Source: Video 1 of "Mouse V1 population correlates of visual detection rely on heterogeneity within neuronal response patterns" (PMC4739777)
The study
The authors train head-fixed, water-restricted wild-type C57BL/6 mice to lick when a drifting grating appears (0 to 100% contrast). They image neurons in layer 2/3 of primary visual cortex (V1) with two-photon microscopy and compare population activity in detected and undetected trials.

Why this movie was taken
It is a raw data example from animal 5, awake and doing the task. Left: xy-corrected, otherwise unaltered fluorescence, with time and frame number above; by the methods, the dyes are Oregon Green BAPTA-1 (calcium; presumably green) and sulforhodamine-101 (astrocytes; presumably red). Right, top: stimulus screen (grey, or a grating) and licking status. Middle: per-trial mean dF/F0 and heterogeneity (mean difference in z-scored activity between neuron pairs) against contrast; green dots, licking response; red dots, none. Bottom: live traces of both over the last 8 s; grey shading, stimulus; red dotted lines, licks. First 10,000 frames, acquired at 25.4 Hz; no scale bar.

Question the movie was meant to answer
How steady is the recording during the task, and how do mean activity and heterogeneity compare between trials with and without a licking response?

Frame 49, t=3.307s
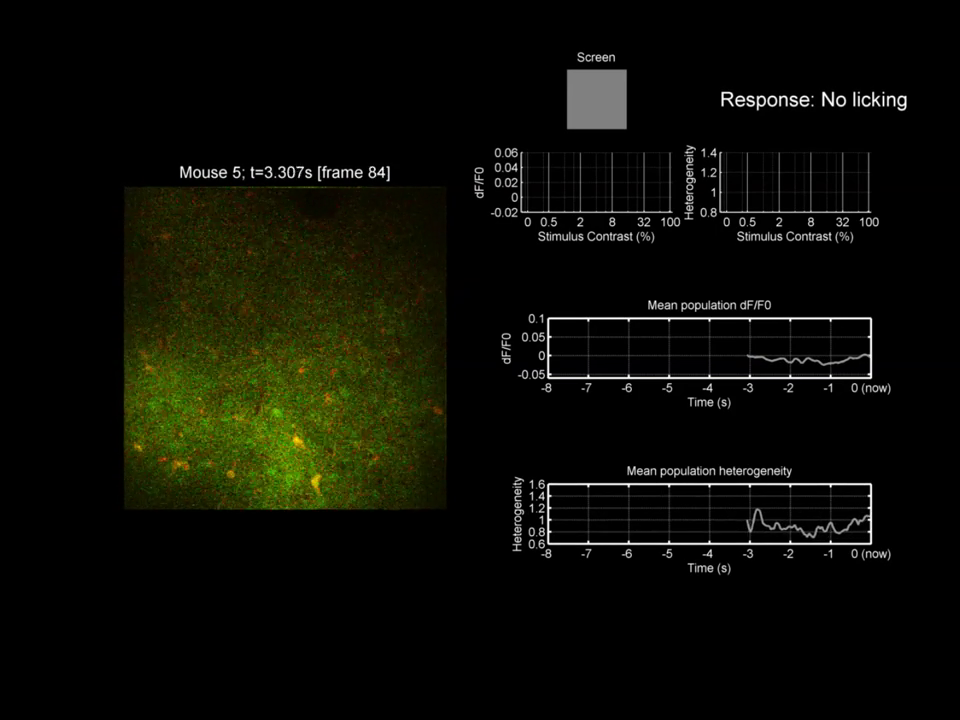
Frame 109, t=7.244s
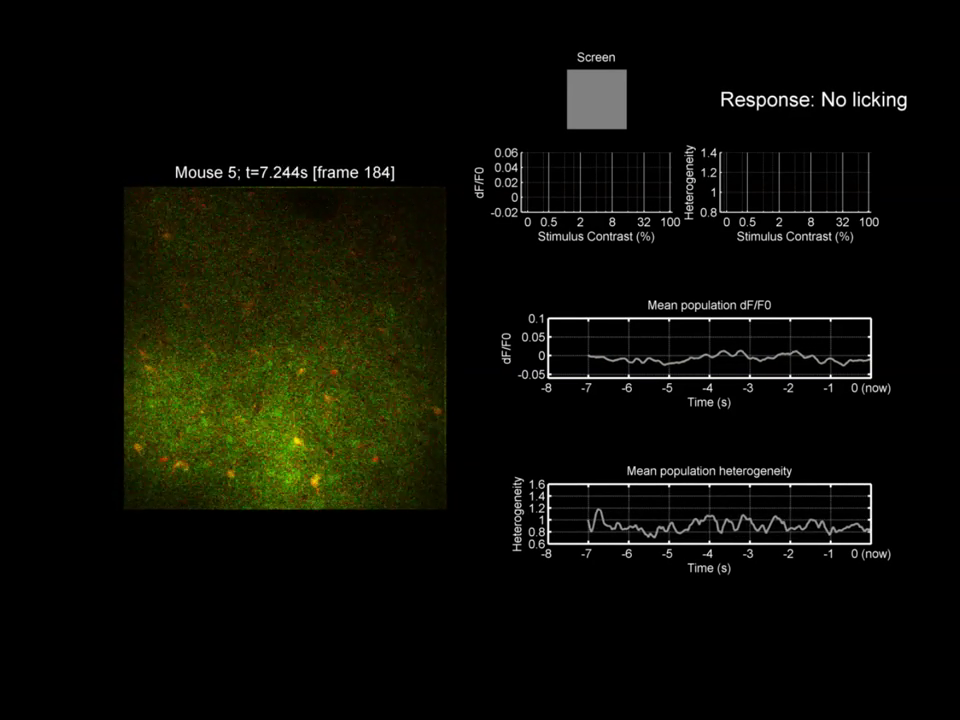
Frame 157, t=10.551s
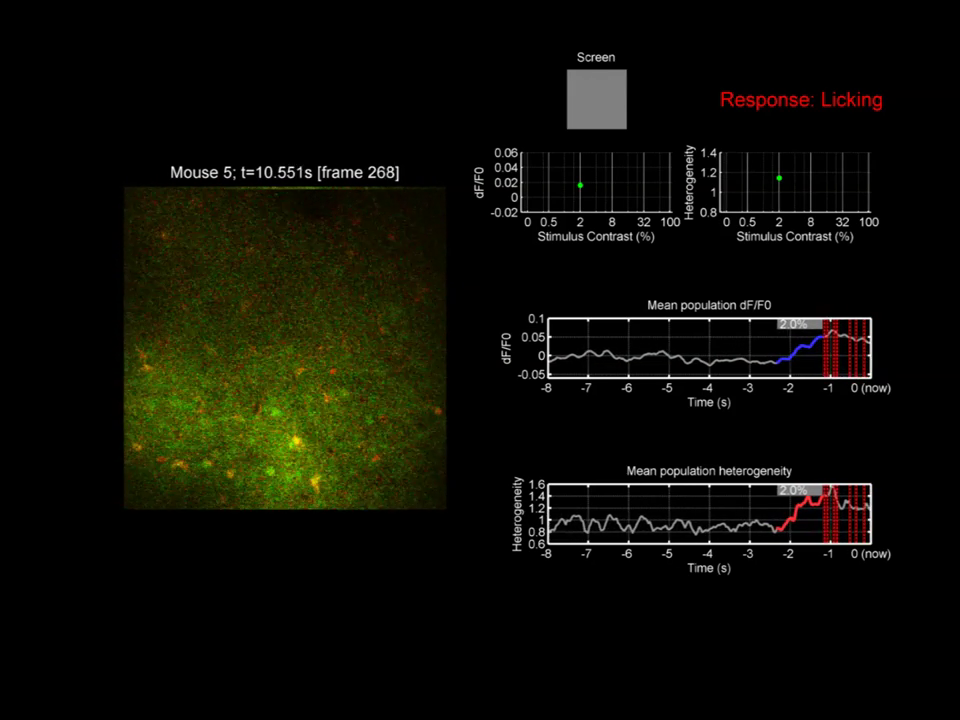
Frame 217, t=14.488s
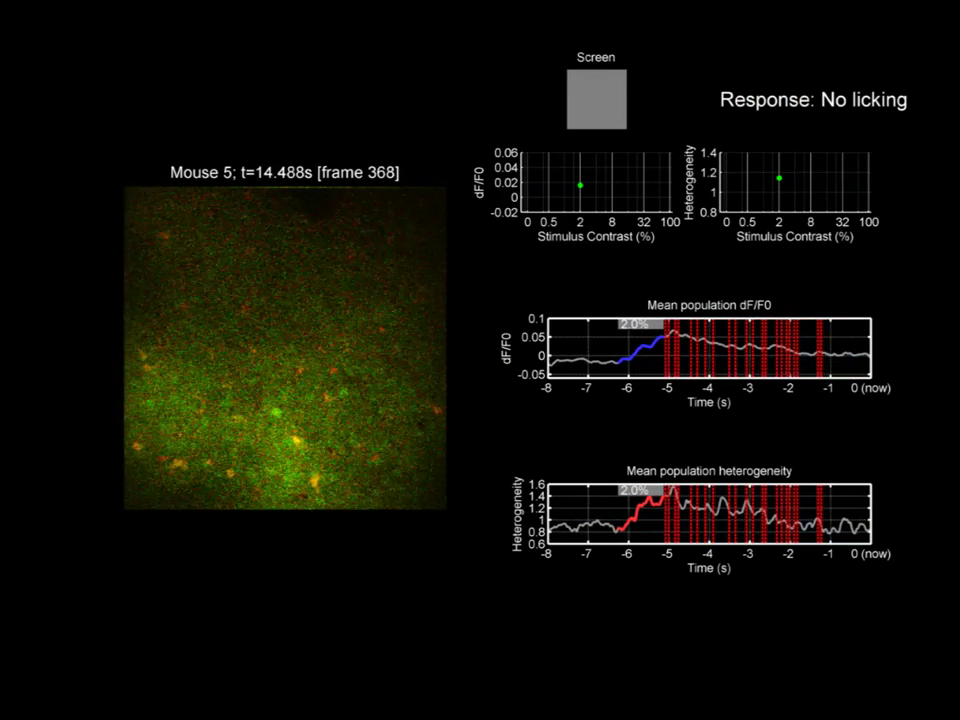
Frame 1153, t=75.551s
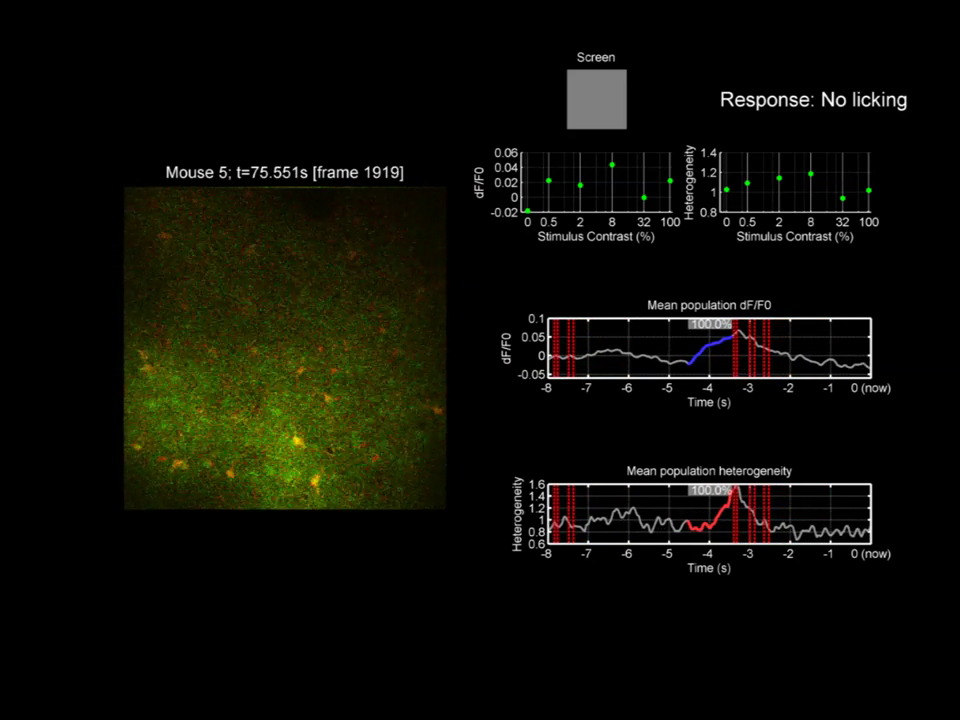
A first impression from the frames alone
Both blank-trial licks fall within about 0.1 s of an unseen trial onset, which is hard to explain by chance. Seen: both licking responses at 0% come about 0.1 s after trial onset, with no grating. My notes called these chance licks. Inference: at one bout on grey every seven seconds or so, chance could readily put a lick somewhere in a 3 s window, but each landing in the first 0.1 s has only about a 1-2% probability, so two in a row is unlikely. About 0.1 s is also very short for a sensory reaction. The mouse may be timing the fairly regular trials, an unshown cue may precede trial onset, or licking may affect how blank trials start or are marked. If so, some short-latency hits at real contrasts may not be visual detections.

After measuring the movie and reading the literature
Two blank-trial licks just after trial onset
In this movie the mouse licked about 0.15 seconds after the start of two of three blank trials; this is real, but two events in one mouse that was licking often at that time can be coincidence, and the authors already treat such very fast responses as likely spontaneous licks.

The decisive tests, lick latencies on every blank trial in every animal and the task code, are unavailable here, so the cause stays inferred. What can be seen is this. Of 28 trials in the movie, three were blank, and in two of them, at 34.3 and 84.8 s, the mouse licked 0.12-0.16 s after onset, equal in 11 frames of each trial. The third blank and the other 25 trials show no lick that early; the next fastest response is 0.35 s. Neither lick continued an earlier bout: the previous licks were 2.77 and 3.83 s before onset. 

Is chance a poor explanation? It depends on what is counted. During the first 100 s, which contain both events, the mouse licked spontaneously 12 times in 58.8 s of grey screen, four times its later rate. Requiring the coincidence on blank trials only gives p = 0.001-0.012, and that counts against my reading. But the pattern was noticed first and tested afterwards, and a fast lick in any trial would have counted. Over all 28 trials, p is 0.064-0.112 from lick rates and 0.21-0.32 with placebo onsets, a perhaps lenient test.

The first reader was right that licking affects trial starts. In 12 of 12 measurable cases the trial began at least 2.77 s after the last lick, with 11 gaps near 2.8 or 3.8 s; none of 4,000 placebo sets did so. Methods describe a required 1-3 s without licking during training. This explains the quiet before onset, not the quick lick after it. It does offer a timing signal, and bouts on grey were commoner after 2.7-4.1 s of quiet (5 bouts) than after 1.5-2.7 s (none). Learned timing thus remains possible, at about 13%. A sensory cue is less likely, since 26 of 28 onsets drew no such lick. Both licks are single marks, unlike 45 of 48 bouts; a detector or logging difference is unresolved.

The source paper is the nearest known work. It discards responses within 150 ms, 0.3-3.5% of trials per animal, as possibly spontaneous. Random licking at its false-alarm rates, read by eye from Figure 1c, predicts 0.4-1.8%, so a twofold excess in some animals is not excluded. The same laboratory later ignored licks in the first 100 ms. Figures 2 and 3 plot activity on blank trials without lick times. What remains is a caution about this movie: two of its green 0% dots rest on about four frames each and sit on the exclusion limit.

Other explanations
1. Timing from the last lick (about 13%). For: onsets cluster about 2.8 and 3.8 s after it (11 of 12 gaps; post-hoc periodicity p about 0.0005), and bouts start more often after 2.7-4.1 s of quiet (0.237/s) than at 1.5-2.7 s (0) or 4.1-8 s (0.107/s) (5, 0 and 5 bouts, too few to settle). Against: no such lick at the other 25 onsets; early bout-start intervals spread over 0.57-8.74 s.
2. Unshown cue at onset (about 4%). For: two equal latencies. Against: 26 of 28 onsets, including the third blank, have no such lick; 0.12-0.16 s is short beside a mean reaction time of about 1.2 s and this mouse's next fastest response, 0.35 s.
3. Detector or logging artefact (about 9%). For: both are single marks, where 45 of 48 bouts have two or more. Against: a single mark also occurs between trials (53.2 s); absent at other onsets. Unrewarded responses may be logged differently; untested, no code.
4. Drawing artefact or lick-triggered trial start (about 4%). Against: constant over 11 frames, and the lick follows onset; the bar is short because a lick ends the stimulus by design.
5. Continuation of an earlier bout: excluded for both licks.

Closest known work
Nearest: PMC4739777 (the source paper; opened). Same: very fast responses after onset, attributed to spontaneous licking and removed; lick-free wait before trials. Different: no blank-trial latencies given. Left as new: only the two timed events and the measured 2.8/3.8 s lick-to-onset gaps in one mouse, the latter a consequence expected from the stated rule.
PMC9126973 (Oude Lohuis et al. 2022, same laboratory; opened). Same: licks in the first 100 ms not counted as too early; licks on catch trials called spontaneous; task B rewards 140-1000 ms only. Different: other tasks, exponential intervals, no lick-locked onsets in the passages read.
PMC3919818 (Guo et al. 2014; opened). Same: head-fixed mice in go/no-go tasks are biased towards licking; grace period used. Different: whisker task.
PMC6141755 (temporal expectation in mice; seen in a check, not opened): a lead for the timing rival only.

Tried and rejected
Earlier bout continuing: rejected for both licks. Drawing error: rejected (11 frames each). Cue at every onset: 26 of 28 onsets lack the lick. Detector artefact: not settled. My first all-trial estimate used one pooled lick rate (p=0.042-0.067); lick rate falls fourfold, so I replaced it by period-specific rates (p=0.064-0.112) and a placebo-onset test (p=0.21-0.32). The blank-only counts stayed low under every method (p=0.001-0.012) and count against my reading. Late-session rate (0.05/s) applied to early events: rejected, rate not constant. Hazard by quiet time: uneven, in favour of the timing rival, but small counts. Five literature searches on lick latency, lick-free starts and anticipatory licking gave nothing closer, judged by titles and openings.

